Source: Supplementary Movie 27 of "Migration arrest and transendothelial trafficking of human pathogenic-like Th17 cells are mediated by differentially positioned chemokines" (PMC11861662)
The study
The authors sort subsets of human blood CD4+ T cells by the chemokine receptors CCR6 and CCR2, perfuse them through flow chambers over cytokine-activated human endothelial cell monolayers, and use receptor blockers and altered ligands to test what each receptor does.

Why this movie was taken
It is the inhibitor-treated member of a pair. The monolayer is human umbilical vein endothelial cells (HUVECs), transduced with lentivirus encoding a chimera of the CCR2 ligand CCL2 and the glycosaminoglycan-binding tail of CXCL9, then activated with TNF-α. The perfused cells are CCR6+(high)CCR2+ T cells treated with the CCR2 antagonist BMS22, which stays in the medium; the partner movie is without it. Single panel, grey transmitted-light (DIC) view, 20× objective, no fluorescent marker shown. Protocol: shear stress 0.75 dyne/cm² for 4 min, then 3 dyne/cm² for 16 min. The authors scored cells passing under the monolayer by stepwise darkening. Printed clock 0 to about 20 min; scale bar 100 µm.

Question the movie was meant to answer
How do these T cells interact with endothelium making the chimeric ligand when CCR2 is blocked?

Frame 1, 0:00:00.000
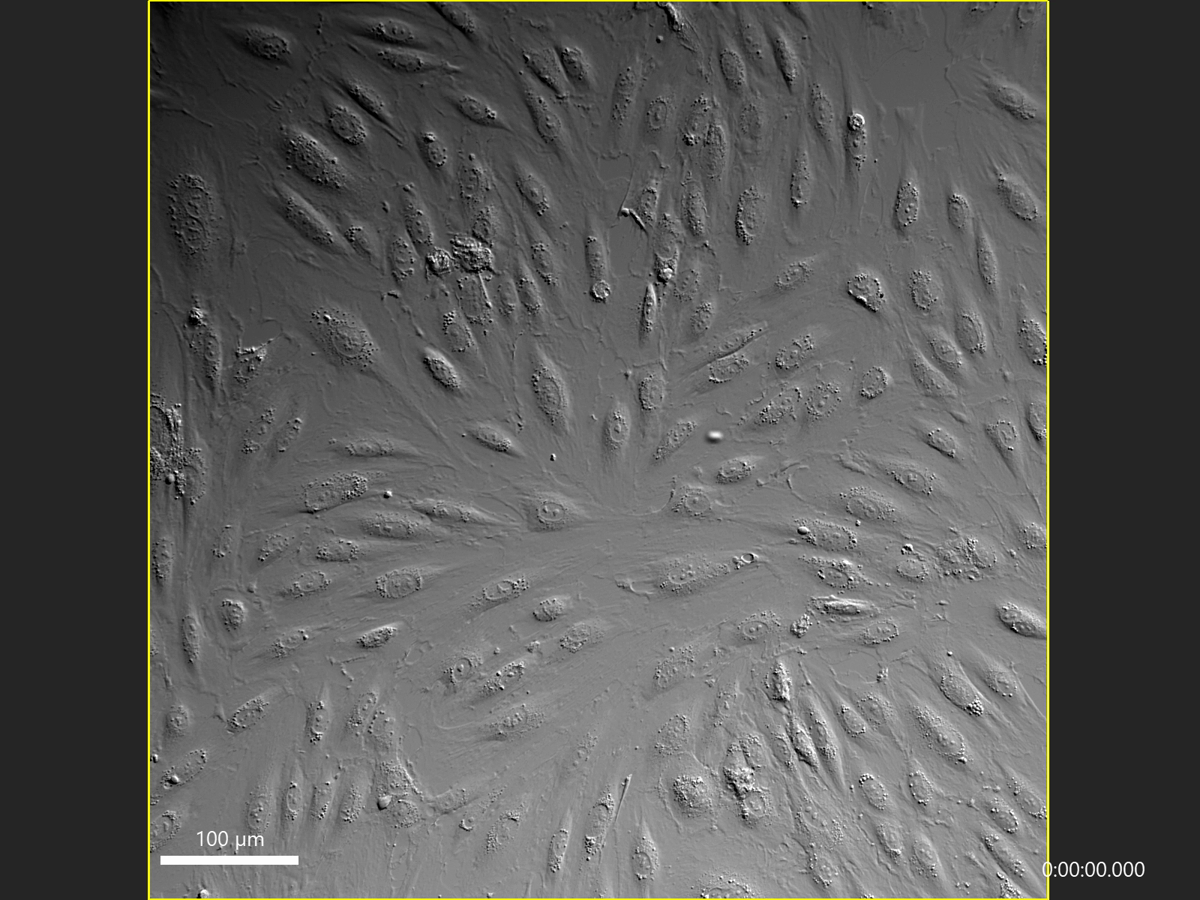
The endothelium is intact and T cells have barely begun to arrive, so this is the baseline for the assay. The HUVECs form a nearly continuous sheet of flat, spindle-shaped cells in locally aligned swirls, with granule-ringed nuclei, visible nucleoli and thin overlapping borders. A few cells are rounded or clumped, probably dying or poorly attached, and should not be counted as lymphocytes. One small, smooth, slightly smeared body near the centre may be a T cell carried in the flow.

TNF-α is known to make such endothelium display E-selectin, VCAM-1, ICAM-1 and chemokines. In general, T cells tether and roll, chemokine receptors then activate integrins for firm arrest, and the cells flatten, crawl to a junction and squeeze beneath the sheet. Here the HUVECs also make CCL2 carrying the CXCL9 tail, which should hold it on surface glycosaminoglycans instead of letting it wash away; DIC cannot show this.

CCR6+CCR2+ cells can probably still use CCR6 or other receptors to arrest, so blocking CCR2 with BMS22 tests whether the tethered ligand acts through CCR2 on arrest, on crossing, or on both. No arrested, crawling or transmigrated T cell can be confidently identified yet.

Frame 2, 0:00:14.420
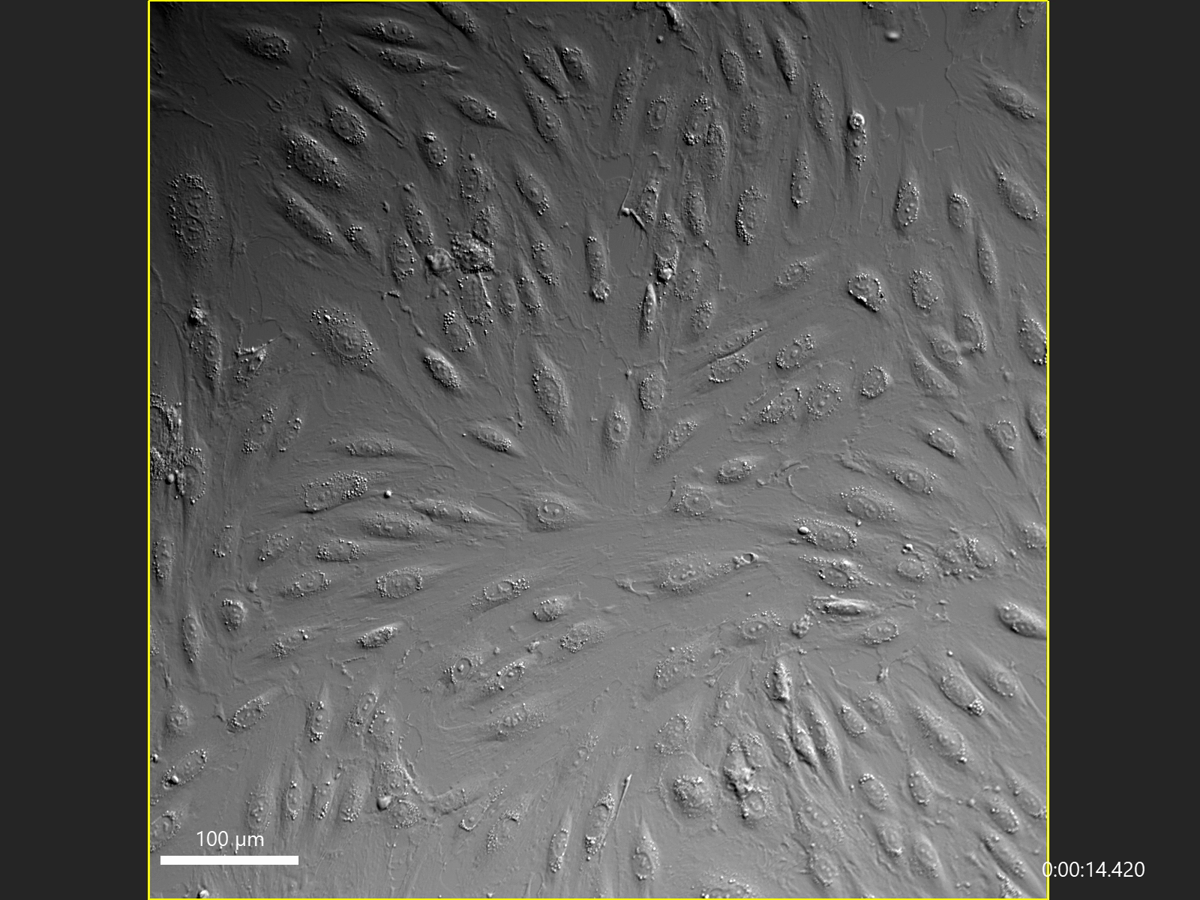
The T cells appear to be just starting to reach this field, and none has visibly committed to the endothelium. The smooth, smeared body near the centre has gone, which supports the earlier guess that it was a T cell in transit. To leave the field within 14 s it would have needed at least about 17 µm/s, so it did not arrest and was probably drifting in the flow or only briefly tethered. Two others are now in view: a smooth, bright body over the endothelium near the upper edge and a fainter, blurred one overlying two neighbouring HUVECs on the right. A single view cannot show whether either is flowing, rolling or stopped.

The HUVEC sheet stays closed, with nuclei and borders in place, and its rounded clumps largely persist, so they are part of the starting monolayer.

One lost cell says nothing about BMS22: selectin tethering generally does not need CCR2, and failure to arrest is common. There is still no flattening, crawling or stepwise darkening to score.

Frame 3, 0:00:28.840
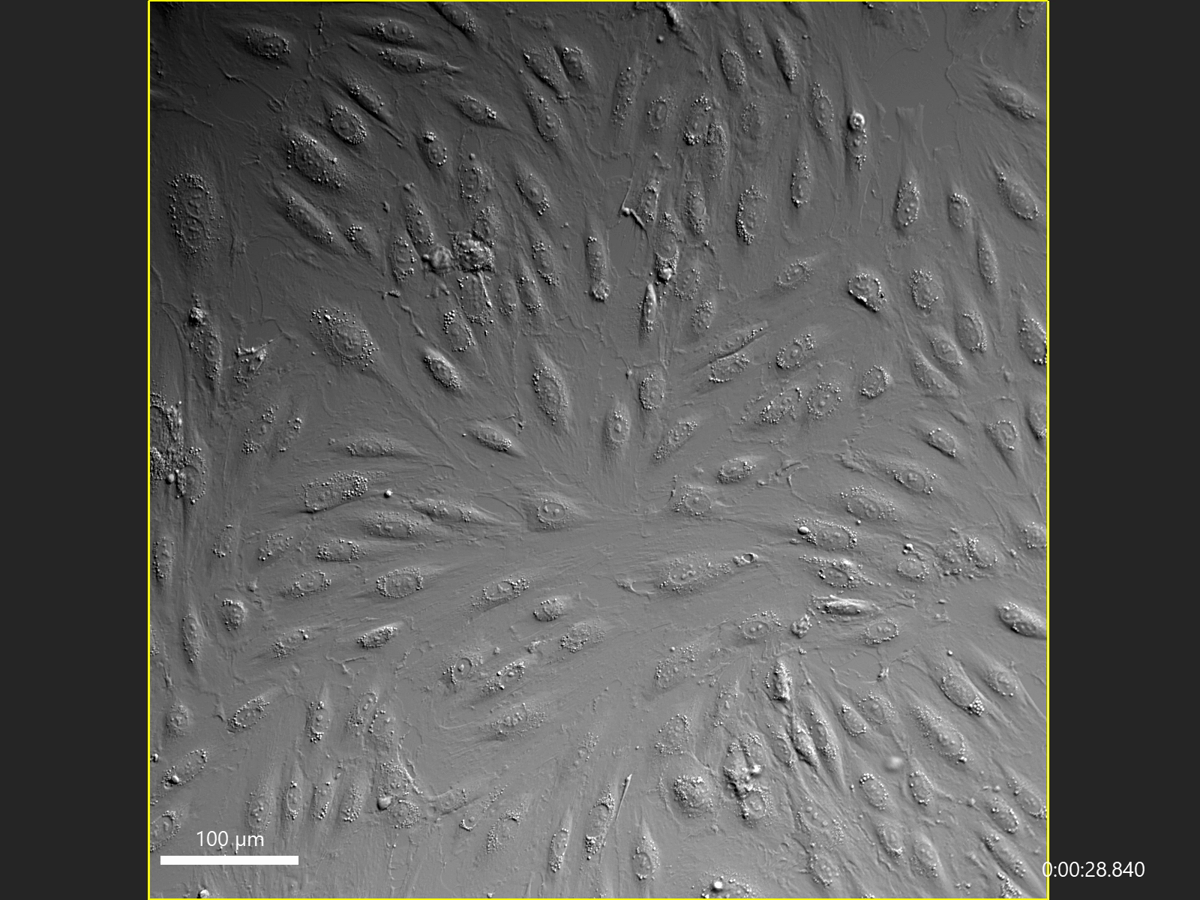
T cells are now passing over the endothelium, but none seen so far has held its place from one frame to the next. The bright body near the upper edge is gone, and so is the fainter, smooth body that overlay two neighbouring HUVECs on the right side of the field. Two new bodies have appeared: a soft-edged one over the HUVECs at lower right, probably moving or slightly above the focal plane, and a sharper, bright one at the lower edge that may have just tethered.

At frames 14 s apart, I cannot match departing cells to arriving ones, so rolling, brief tethering and free flow remain indistinguishable. This turnover fits the low-shear loading phase, when selectins and VCAM-1 generally capture cells before chemokine signals stabilise arrest. It does not yet show an effect of BMS22. The HUVEC sheet is unchanged, and no T cell has visibly spread, crawled or darkened.

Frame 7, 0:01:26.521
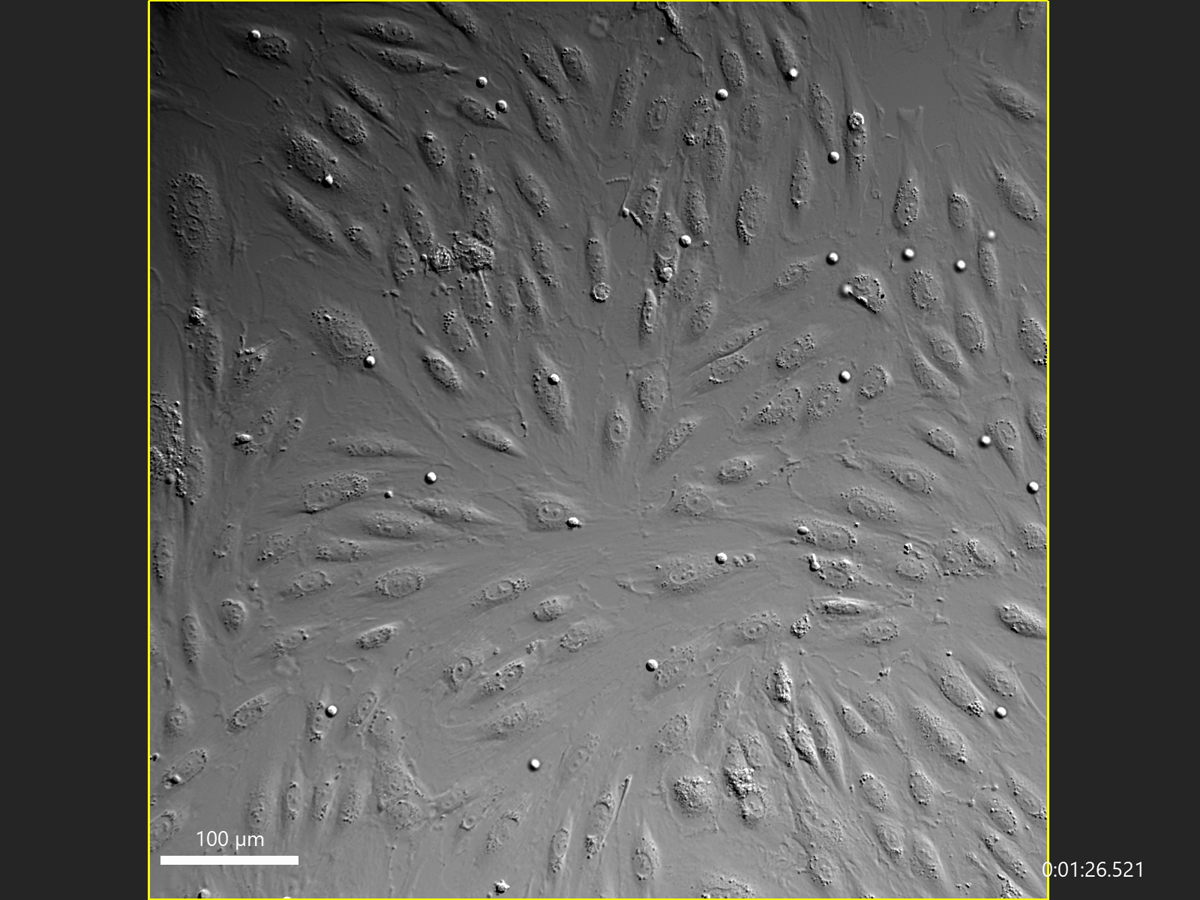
T cells are now stopping on the endothelium, so arrest has begun with CCR2 blocked. The field has gone from almost no bound cells to roughly two dozen bright lymphocytes. At least two have held their places for about 43 s, and several others, including one above a HUVEC nucleus, for about 29 s. Others bound only briefly or passed slightly out of focus, so capture and release continue alongside stable adhesion.

One cell near the upper edge shifted about 11 µm in 29 s, which could be slow rolling or early crawling. Most remain round, but a few, including one beside a central HUVEC, look irregular and may be starting to polarise.

Arrest probably depends on VCAM-1 and ICAM-1 binding integrins activated through CCR6 or other receptors. If BMS22 is fully effective, CCR2 is not essential for this step, though only the partner movie can show a reduction. A slight focus change has darkened the HUVEC granules; I see no convincing transmigration.

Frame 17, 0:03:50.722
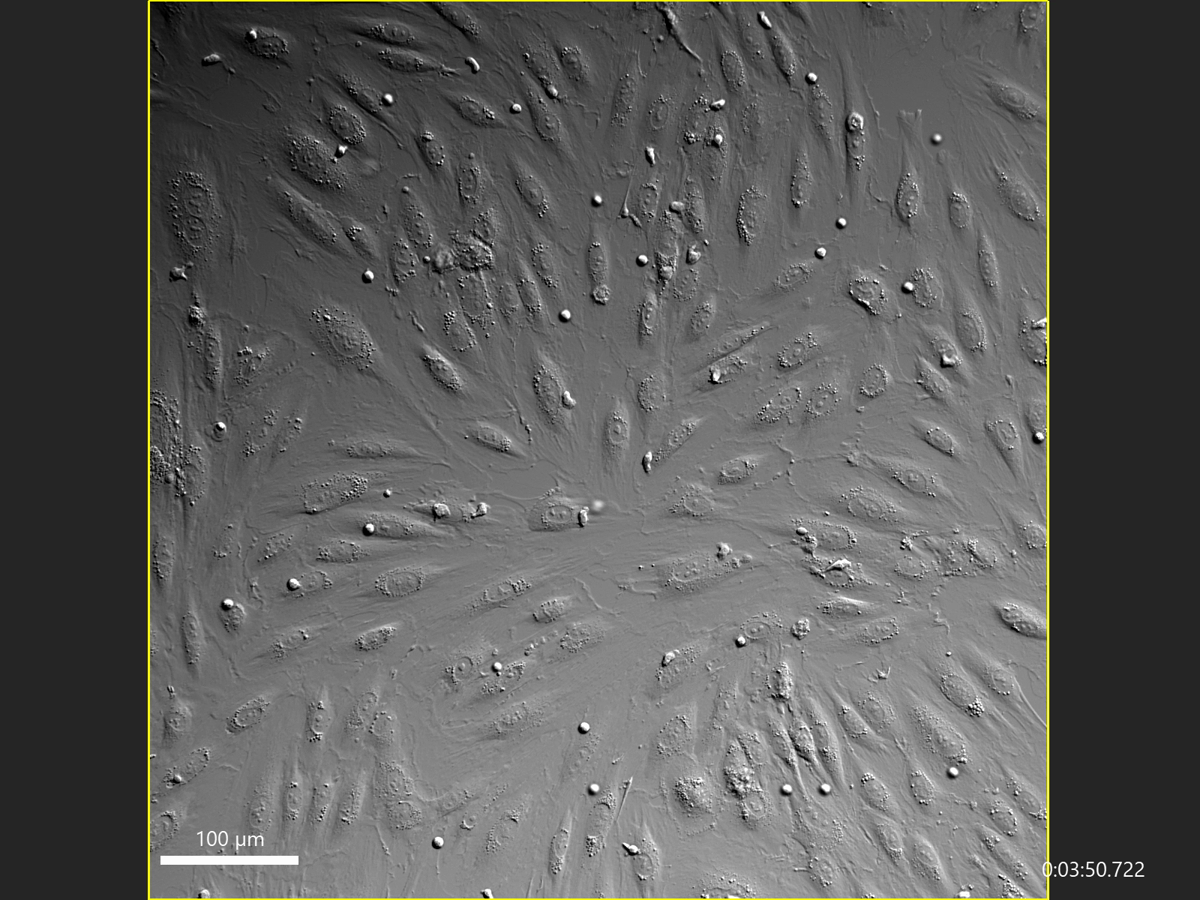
The arrested T cells are now polarising and crawling, so CCR2-blocked cells progress beyond arrest, and one may be starting to go under. The cell beside a large HUVEC nucleus toward the upper left travelled about 23 µm, and the one over a HUVEC nucleus moved about 17 µm to its margin, roughly 7-10 µm/min. They headed in nearly opposite directions, both mostly across the axis along which free-flowing cells streak, so drag alone cannot explain the movement. They are probably crawling by actin-driven protrusion and cycling integrin attachment.

Timing varies: one cell became irregular within about 15 s of being seen bound, whereas another near the centre stayed round for over a minute before elongating in place. Many early round cells have detached while newcomers have replaced them, so attachment is still often reversible.

Near the left edge, a T cell that was lobed and bright until about 3:22 has become a smaller bright knob with a thin grey crescent spread beside it by 3:36. This may be a lamella sliding beneath a HUVEC border, or spreading on top. CCR6 or other chemokine receptors probably supply the activating signal, assuming BMS22 blocks CCR2 fully. The other polarised cells remain bright above the intact HUVECs.

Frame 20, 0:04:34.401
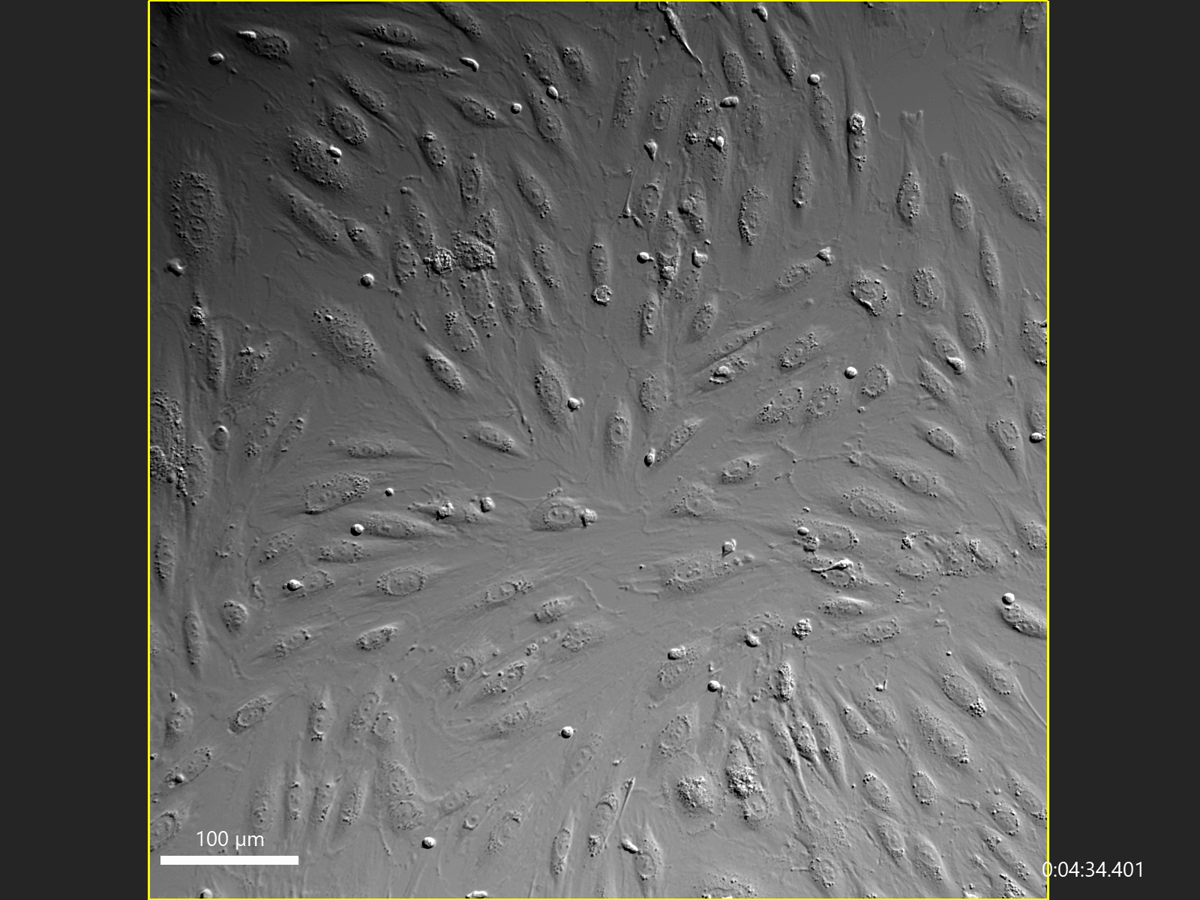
The endothelium has lost its weakly bound T cells in one step, while most cells that had polarised or flattened stayed. About a dozen smooth, round lymphocytes vanish between clock 3:51 and 4:05, and losses then become sparse. This timing fits the programmed fourfold rise in shear at 4 min, so the cause is probably greater drag breaking bonds that integrins had not yet reinforced. Three round survivors slip about 7-12 µm the same way along the flow axis, probably downstream; one moves almost entirely in the first 15 s and then holds.

The irregular cells, including the upper-left crawler and the one beside the central HUVEC, shift only a few micrometres. Their flatter shape probably lowers drag and spreads load over more integrin bonds. At least two newcomers also hold, so stable capture continues at the higher shear.

The left-edge T cell now gives the first good sign of crossing despite BMS22: its grey part has grown into an oval and its bright part is only a cap at one end. That split, bright outside and grey inside, is what a cell halfway under the sheet should look like. Shear-resistant adhesion also forms despite BMS22, though one movie cannot show whether blockade increased detachment.

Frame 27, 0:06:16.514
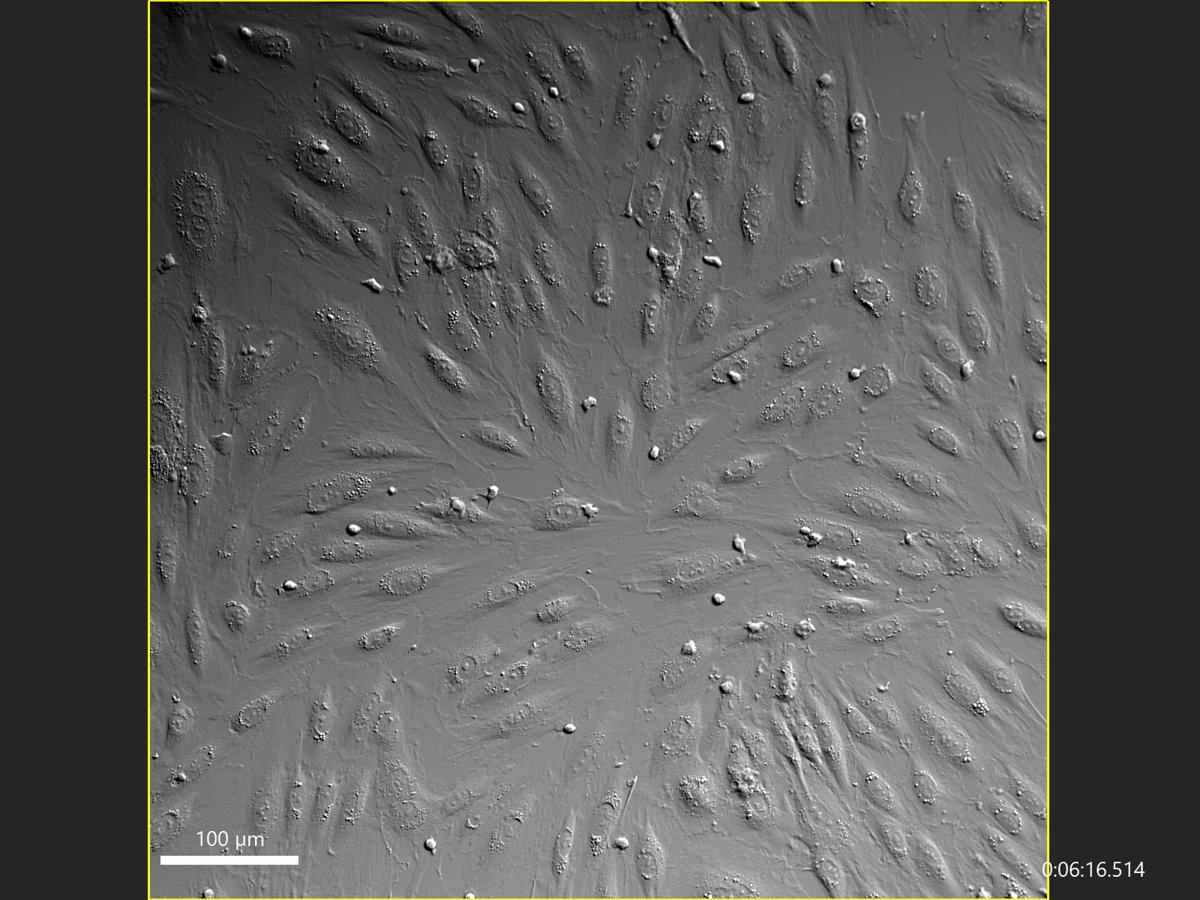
The endothelium is now holding a largely settled set of T cells under 3 dyne/cm², and many of them are changing from round to irregular. One round cell beside a dense HUVEC cluster polarises almost in place. Others shift roughly 8-13 µm in differing directions, faster than the slight field drift, so they are probably crawling. An elongated cell over a HUVEC on the right retracts its tail and becomes compact, which suggests actomyosin-driven shape change.

Capture also continues. A round cell appears to roll in one straight line for about 200 µm, fast at first (about 6 µm/s), then 4, then 1, before holding for at least 29 s. If these sightings are the same cell, this is rolling slowing into arrest, probably as selectin bonds give way to activated integrins. BMS22 does not abolish that sequence, so CCR6 or another signal probably suffices.

The left-edge T cell goes further under: by 6:17 most of it is a flat grey body and its bright cap has shrunk to a rim, the stepwise darkening expected of transmigration. Most other polarised cells remain bright above the intact sheet, so crossing still lags well behind adhesion.

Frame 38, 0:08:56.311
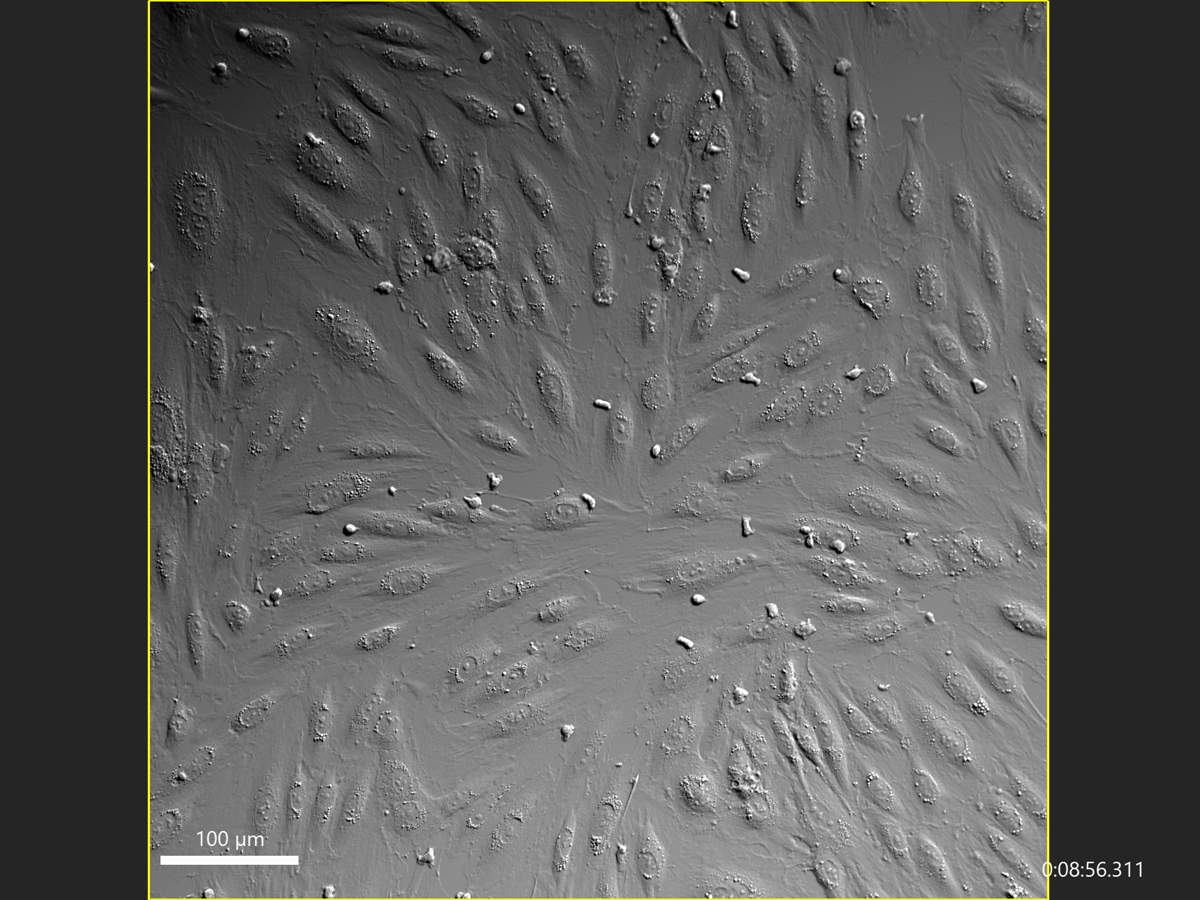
The arrested T cells are now in sustained crawling over the endothelium, few leave despite 3 dyne/cm², and a minority are going under it. The elongated cell between two groups of HUVECs advances steadily about 22 µm, roughly 8 µm/min. Another, toward the lower right, creeps about 13-15 µm in nearly the opposite direction, and a third moves roughly across both, so flow is not simply pushing them. A bilobed cell near the centre becomes a smooth rod within about 90 s while moving less than a cell length. Actin protrusion, actomyosin contraction and integrin turnover probably drive this motility, with CCR6 or other signals sustaining it under BMS22.

The left-edge cell loses nearly all of its bright rim by 8:56 and shifts along as a flat grey body, so it has almost certainly crossed, about five minutes after its first grey crescent. From about 8:00 three more begin the same change. A T cell on a granular HUVEC toward the top shrinks to a bright dot, while one beside the granular HUVEC cluster at upper right and one near the lower edge become compact and push out grey lobes.

Most T cells stay bright above the intact sheet. Crossing is therefore slow and uncommon with CCR2 blocked, but not absent.

